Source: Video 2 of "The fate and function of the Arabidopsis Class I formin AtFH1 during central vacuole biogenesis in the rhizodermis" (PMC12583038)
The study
The authors use live imaging of Arabidopsis thaliana seedling roots to follow AtFH1, a membrane-spanning formin (a protein that organises actin), and to test whether it has any role in the organisation and movement of the vacuole in the root epidermis (rhizodermis).

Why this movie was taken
It is one of a pair showing rapid tonoplast movements; the companion, Video 1, is wild type. This one is the loss-of-function mutant fh1:CRISPR. The plant expresses VHP1:mGFP, a marker of the tonoplast (the membrane around the vacuole), shown as white on black. It is a single-channel, single-panel movie; the methods describe single-plane spinning disc confocal recordings, corrected for growth drift and rotated so the root is vertical, which probably explains the black corners. No drug treatment is mentioned. The printed clock runs from 0 to 120 s; with 61 frames this is about 2 s per frame. Scale bar 10 µm.

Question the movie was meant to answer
How does the tonoplast move and change shape over two minutes in root epidermal cells of the mutant, and does this differ from wild type?

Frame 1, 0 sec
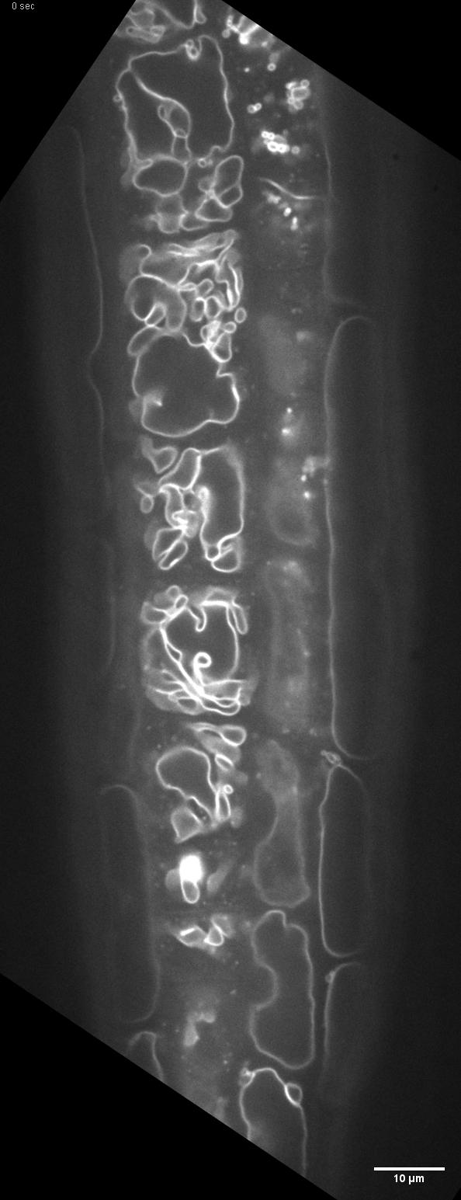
The vacuoles of these root epidermal cells are being filmed partway to the single large central vacuole of a mature plant cell, a change that in Arabidopsis roots takes place mainly in the transition zone (PMC12821817). VHP1:mGFP is a proton-pumping pyrophosphatase of the tonoplast, so it outlines the membrane while the lumen stays dark. In Arabidopsis roots, impairing actin and myosin abolishes auxin-induced reshaping of the vacuole (PMC6801981). The formin AtFH1 could link membrane to actin; here it is missing, so the test is whether the tonoplast still remodels over two minutes.

At the start, the short cells of the middle file hold intricate vacuoles: large lumens ringed by small lobes, stacked folds and, in one cell, a hooked membrane curling into the lumen. The brightest lines are probably two tonoplasts pressed together around thin cytoplasm. Profiles that look separate may join outside this single plane. The narrower file beside it holds much smaller, brighter rings and tubules, so it is probably a hair-cell file and the middle one a non-hair file, whose vacuoles are less fragmented at this stage (PMC4384535, PMC12821817). The smooth, single vacuoles along both flanks, one over 60 µm long against 17 to 29 µm for the middle-file vacuoles, probably belong to the lateral root cap, which flanks the meristem up to the elongation zone (PMC7615778). They are a differentiated outer tissue rather than older epidermis. Movement cannot be judged yet.

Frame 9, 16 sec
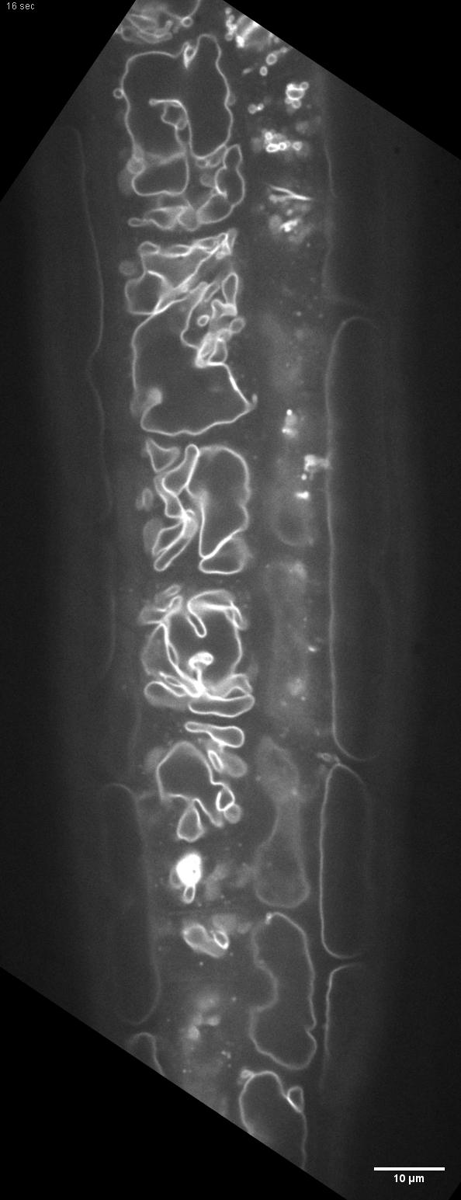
Without AtFH1, the tonoplast still remodels vigorously: within 16 s, the middle-file vacuoles redraw their folds and lobes. In the second cell from the top, the large lumen extends a few micrometres into the region of small lobes, while its notched side straightens and is drawn into a sharp corner. The lobes thin out and gather along one side. Some have probably opened into the large lumen, but they could equally have slid out of this plane.

In the uppermost cell, a membrane fold spanning the lumen loses its connection to the side wall within about 2 s, then bends into a hook. A strand or sheet may have detached, or its attachment left the plane. Such local pulling suggests cytoplasmic forces, probably actomyosin, rather than slow swelling by water uptake.

The smooth vacuoles of the flanking cells, probably root cap, barely change, so the motion belongs to the folded vacuoles of the epidermis and is not drift of the whole root. Whether its speed is normal cannot be told from this plant alone.

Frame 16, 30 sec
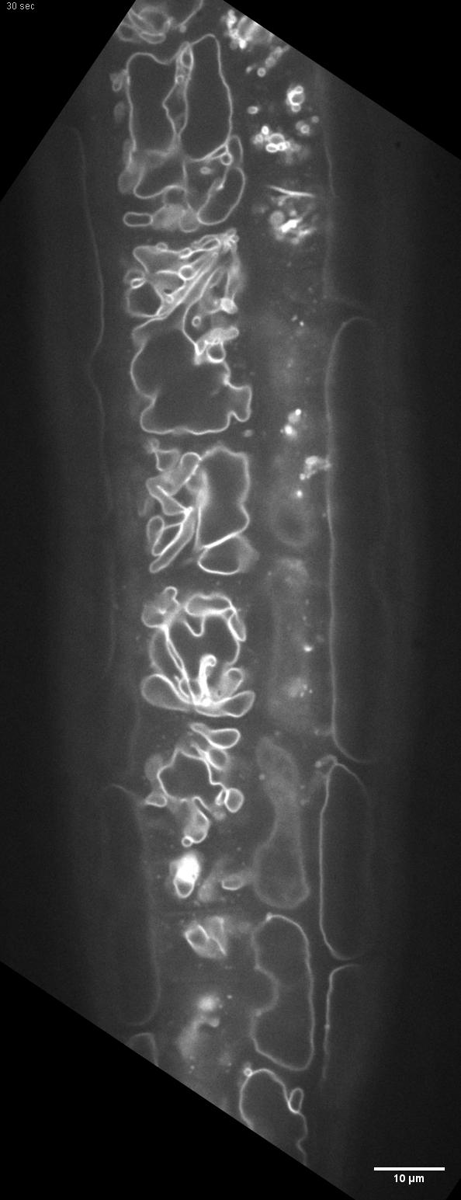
The folded vacuoles are reshaping back and forth rather than steadily simplifying. In the uppermost cell, a projection grows from the upper tonoplast toward the hooked fold, and by about 24 s the two meet as a continuous partition across the lumen. The fold has therefore joined a different site from the side wall it left, so a cytoplasmic strand or sheet has probably been rerouted. Hazy membrane bridges the gap before the junction sharpens, which fits a tilted sheet turning into the plane.

In the second cell, the tonoplast gains complexity: oblique folds multiply into a sheaf converging on one upper corner, probably where cytoplasmic strands gather, beside a membrane sheet now seen nearly face-on. Its large lumen withdraws from the folds, and its taut outline becomes scalloped as the sharp corner blunts into a lobe. Slackened membrane or cytoplasm pushing inward could explain this. It weakens the idea that lobes had permanently merged into the lumen.

Lower in the file, flat folds in the fourth cell round into lobes while its hook straightens. AtFH1 is not essential for such rapid folding, though subtler defects remain possible. The smooth flanking vacuoles, probably root cap, stay quiet.

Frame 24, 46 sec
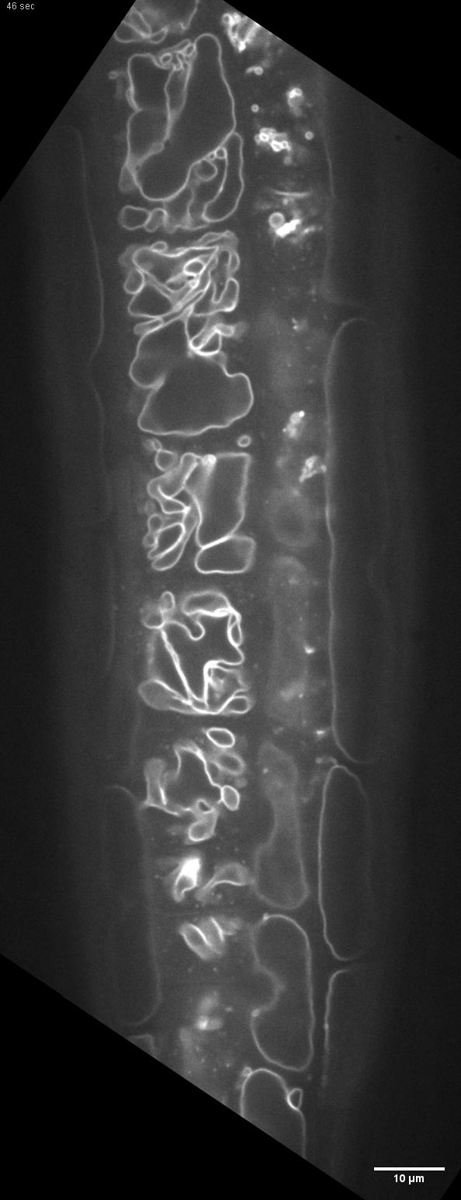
The mutant's folded vacuoles keep exchanging one arrangement for another, with bouts of quick change in different cells. In the uppermost cell, the lower end of the partition swings to the side wall within about 6 s, and the membrane dividing the larger lumen from the lobe below it disappears by 34 s, so that lumen now reaches the lower corner. A tilted cytoplasmic sheet probably swung across the plane; the hazy, partly face-on membrane there fits this, although local fusion of lobes cannot be excluded.

In the second cell, the scalloped lumen smooths by about 38 s, and a membrane fold now appears to cross it, so its scalloping was transient. The sheaf above loosens into a mesh as its folds spread from the shared corner, probably because the strands or forces gathering them there have rearranged.

The fourth cell's hook persists until 40 s, then becomes an angular fold within about 4 s, suggesting sudden rerouting of a strand. The fragmented vacuoles of the narrow neighbouring file, probably hair cells, move too: one hazy profile there begins to sharpen into a ring about 2 µm wide. The smooth flanking vacuoles remain nearly still.

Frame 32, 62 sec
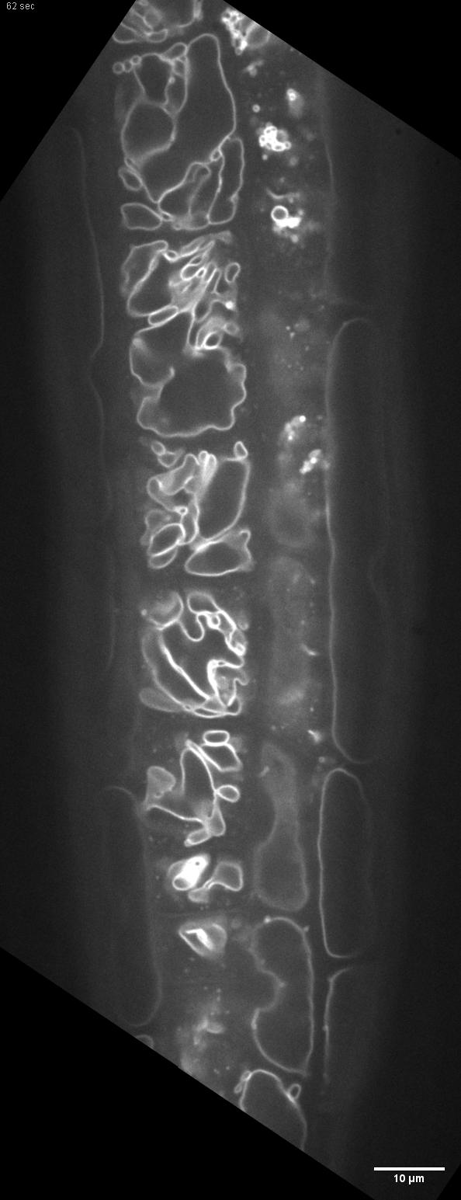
Parts of the mutant's vacuoles are being newly partitioned in some cells while others appear to open. In the uppermost cell, the side wall dents inward and a membrane arc extends across the side lumen, dividing it into two lobes by about 52 s. The arc starts as a hazy edge and sharpens, so a tilted sheet probably turned into the plane, although constriction of the lumen is possible.

In the second cell, the fold crossing the large lumen recedes after about 56 s to a short spur, so the lumen looks continuous with the lobe above it. The partition may have fused open, or a cytoplasmic sheet may have tilted out of this plane; the earlier reversals favour caution. The lower outline scallops again, so this lumen alternates between rounded and slack or indented forms.

In the fifth cell, a blurred lobe sharpens from about 52 s and turns angular beside the large lumen, itself drawn into a tapered shape. Lobes and lumen probably deform each other as cytoplasm pulls or squeezes between them. The fourth cell gains small ring profiles along one side, perhaps cross-sectioned tubules or cytoplasm-filled infoldings.

One smooth, indented vacuole beside the file, probably in the root cap, ripples slightly, so smooth tonoplasts are not wholly static, though far quieter.

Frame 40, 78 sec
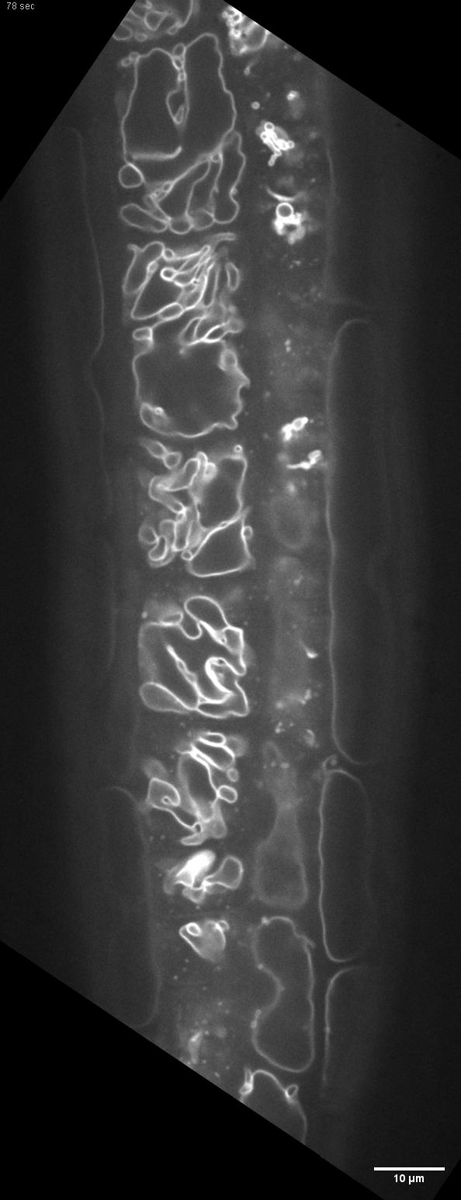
Strands and sheets of cytoplasm are detaching from and re-forming within the mutant's folded vacuoles. In the uppermost cell, the arc dividing the side lumen fades by about 70 s, so its two lobes become one wide lobe. Between about 72 and 76 s the partition between that lobe and the larger lumen then opens, leaving one spur hanging into the lumen and another reaching in from the side wall. Fusion or a broken sheet could do this, but so could tilting out of the plane, and dim membrane still lies between the spurs. Tilting gains support in the second cell, where broad, hazy membrane passes through the lumen before it clears and rounds up by 76 s; the earlier spur was therefore probably the edge of a moving sheet.

In the fourth cell, the long fold splits locally into two lines around a narrow slit, supporting the idea of paired tonoplasts enclosing thin cytoplasm. Its upper end comes free by about 72 s, leaving the lumens on either side apparently continuous. The nearby angular fold curls back into a hook. In the third cell, two lobes press into a shared straight partition, while a notch at one corner becomes a small ring, perhaps a tubule or infolding. Rapid remodelling without AtFH1 continues undiminished.

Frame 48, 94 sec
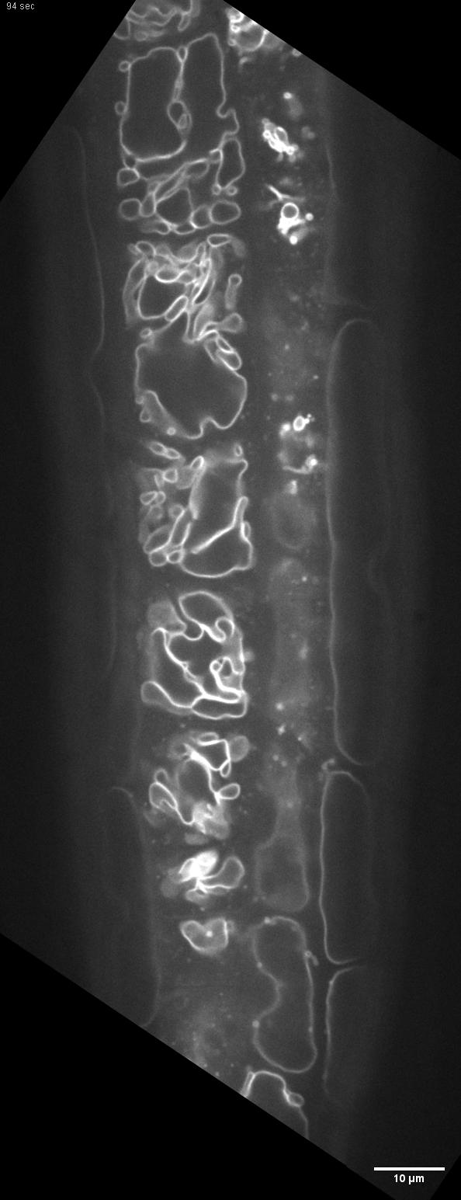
Partitions inside the mutant's vacuoles close in some cells while one opens in another, so the folded vacuoles still show no net progress toward one lumen. In the fourth cell, the long fold, free-ended at 80 s, joins the upper tonoplast by 84 s and divides the lumen. The hook beside it thickens and closes into a small loop by 94 s, perhaps trapping a pocket of cytoplasm. In the uppermost cell, the two spurs draw together and dim membrane again bridges them by 94 s, nearly re-enclosing the larger lumen; this weakens permanent fusion as the cause of the earlier opening.

In the third cell, the shared partition's outer end extends along the side wall, then its inner end comes free by 94 s, leaving the two lobes apparently continuous. A strand may have pulled the sheet sideways, or its attachment tilted out of plane. Nearby folds become small rings, probably tubules in cross-section.

In the second cell, a bright patch of membrane on one side of the lumen resolves into small loops that push into it. The lumen is indented again, its upper end drawn to a point among the folds. The smooth flanking vacuoles, probably root cap, stay quiet.

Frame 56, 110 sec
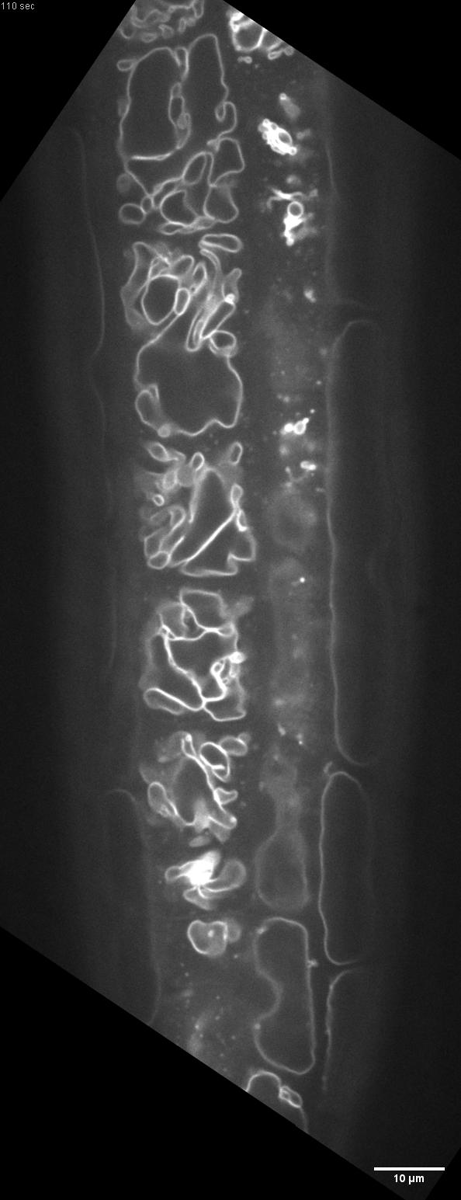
Neighbouring lobes in the mutant's folded vacuoles press together and re-partition, and openings seen earlier close again. In the uppermost cell, a lower side lobe swells by about 102 s, two small rings beside it disappear, and it then shares a wall with the lobe above. The rings may have fused with a neighbour, but could equally have left this plane. The wall persists to 110 s, so contact has not visibly led to merging. The upper strand of the partition between the two main lumens comes apart at about 104 to 108 s and is nearly rejoined by 110 s, another opening that does not last.

In the third cell, the partition that had come free straightens diagonally by about 106 s and again separates two lumens, now both triangular. Such straightness suggests a sheet under tension, and its return argues against permanent fusion.

The second cell's sheaf separates into narrow loops around a rounding lumen, while a lobe pushes into the large lumen below. In the fourth cell, a bright knot, probably crowded membrane, gathers at the side wall beside the loop from about 96 s, and the upper lobe becomes subdivided.

The smooth flanking vacuoles remain quiet, so fast, reversible remodelling continues without AtFH1.

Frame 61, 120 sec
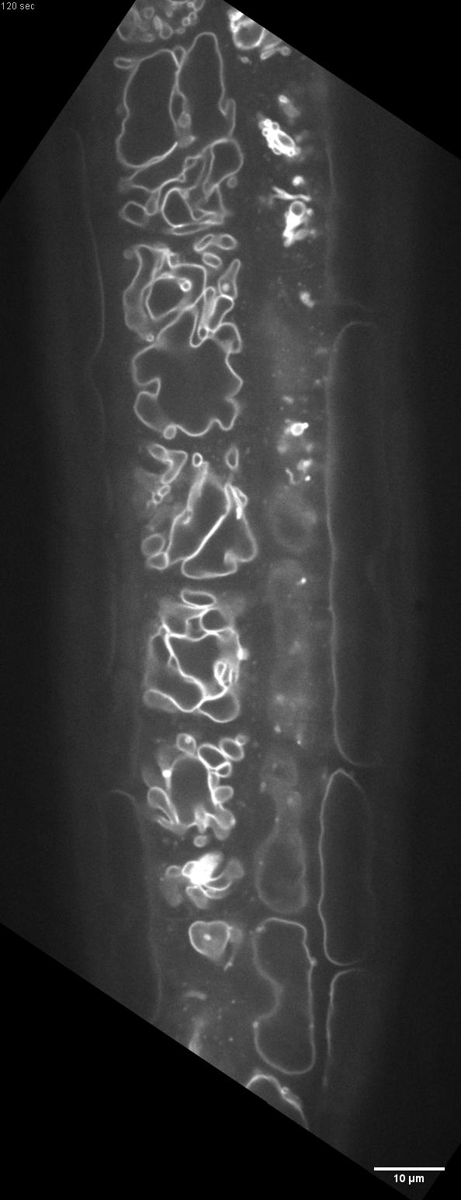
Over the last ten seconds the mutant's tonoplast is as mobile as before, and lobes are again opening and indenting without net progress toward one lumen. In the second cell, the partition around the lower side lobe shortens by about 114 s to a blunt inward finger, leaving lobe and lumen apparently continuous. The opposite side, smooth at 110 s, then buckles into notches by 118 to 120 s. Cytoplasm probably pushes inward, or strands pull locally, on slack membrane. Above, a narrow loop broadens into an arched pocket beside the rounded lumen, and a small ring moves from their shared border to lie inside that lumen by 118 s, perhaps a cytoplasmic strand in cross-section or an infolding.

In the uppermost cell, the upper strand of the partition thins to a nearly single line and is continuous with the loop below it again, while the loop itself persists. The third cell's taut partition bows slightly. In the fourth cell the loop narrows into closely spaced folds and the bright knot beside it shrinks without vanishing, so the crowded membrane is only partly dispersed.

The smooth flanking vacuoles remain quiet. AtFH1 is therefore dispensable for rapid remodelling in this root; a subtler difference in rate would need many roots of each genotype.

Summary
The tonoplast, marked by VHP1:mGFP, is folded in the epidermis of this mutant root. In the short cells of the middle file, probably non-hair cells, lobes, folds and partitions surround larger lumens; the narrower neighbouring file, probably hair cells, holds small rings and tubules. Smooth single vacuoles along the flanks probably belong to the lateral root cap. Without AtFH1, the folded form remodels within seconds. In the uppermost cell, a fold leaves the side wall at once, joins a projection from the upper tonoplast by about 24 s, and the resulting partition opens at about 72–76 s and is dimly bridged again by 94 s. An arc divides its side lumen by about 52 s and fades by 70 s. The second cell's lumen alternates between rounded and scalloped, ending deeply indented at 120 s. The third cell's partition comes free by 94 s and divides the lumen again by about 106 s. The fourth cell's long fold frees its upper end by about 72 s and rejoins by 84 s. Cytoplasmic strands and sheets, probably driven by actomyosin, could pull and push this slack membrane. No folded vacuole visibly progresses to a single lumen within two minutes.

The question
The movie answers the first part. In the mutant, the tonoplast moves quickly and reversibly: partitions swing, detach and reappear, lobes swell or indent, and folds gather and spread. AtFH1 is therefore not required for rapid movement in this root, although other formins might compensate. The wild-type companion, Video 1, shows the same repertoire of hooks, rings, folds and transient partitions. After 10 s, the membrane pattern of a cell correlates with itself at 0.50–0.66 in five mutant cells and 0.57–0.72 in six wild-type cells, against 0.86 or more for smooth flanking vacuoles in both. The mutant is thus not visibly slower, but with one root of each genotype a modest difference in either direction cannot be excluded. A single plane also cannot separate true fusion or fission from tilting membrane.

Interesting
1. Motion accompanies the folded vacuoles of the epidermis, while smooth flanking vacuoles stay quiet. Because these are probably root cap, a different and more differentiated tissue, the contrast may reflect cell type as much as vacuole form: pressure may hold their tonoplasts taut, or streaming beside them may be weak. Following epidermal cells until their own vacuole becomes smooth, with mild osmotic shifts or actin and myosin inhibitors, would separate these.

2. Partitions open and return in the first, third and fourth cells, suggesting that many lobes belong to one connected vacuole. Photobleaching in other Arabidopsis roots shows that the tubular vacuoles of young cells form a connected network (PMC11635288). I am moderately confident, because tilting explains the reversals without repeated fusion and fission, and dim membrane remains in the first cell's gap. Fast volume imaging, or photobleaching a lumenal dye in one lobe of these cells, would test continuity.

3. The fifth cell's lumen, angular at 30 s and tapered at 62 s, is ringed by small lobes at 120 s. Cytoplasm may infold slack tonoplast around its edge, or lobes may have entered the plane. Confidence is low. Volume imaging with a cytosolic marker, measuring vacuole surface and volume, would distinguish these.

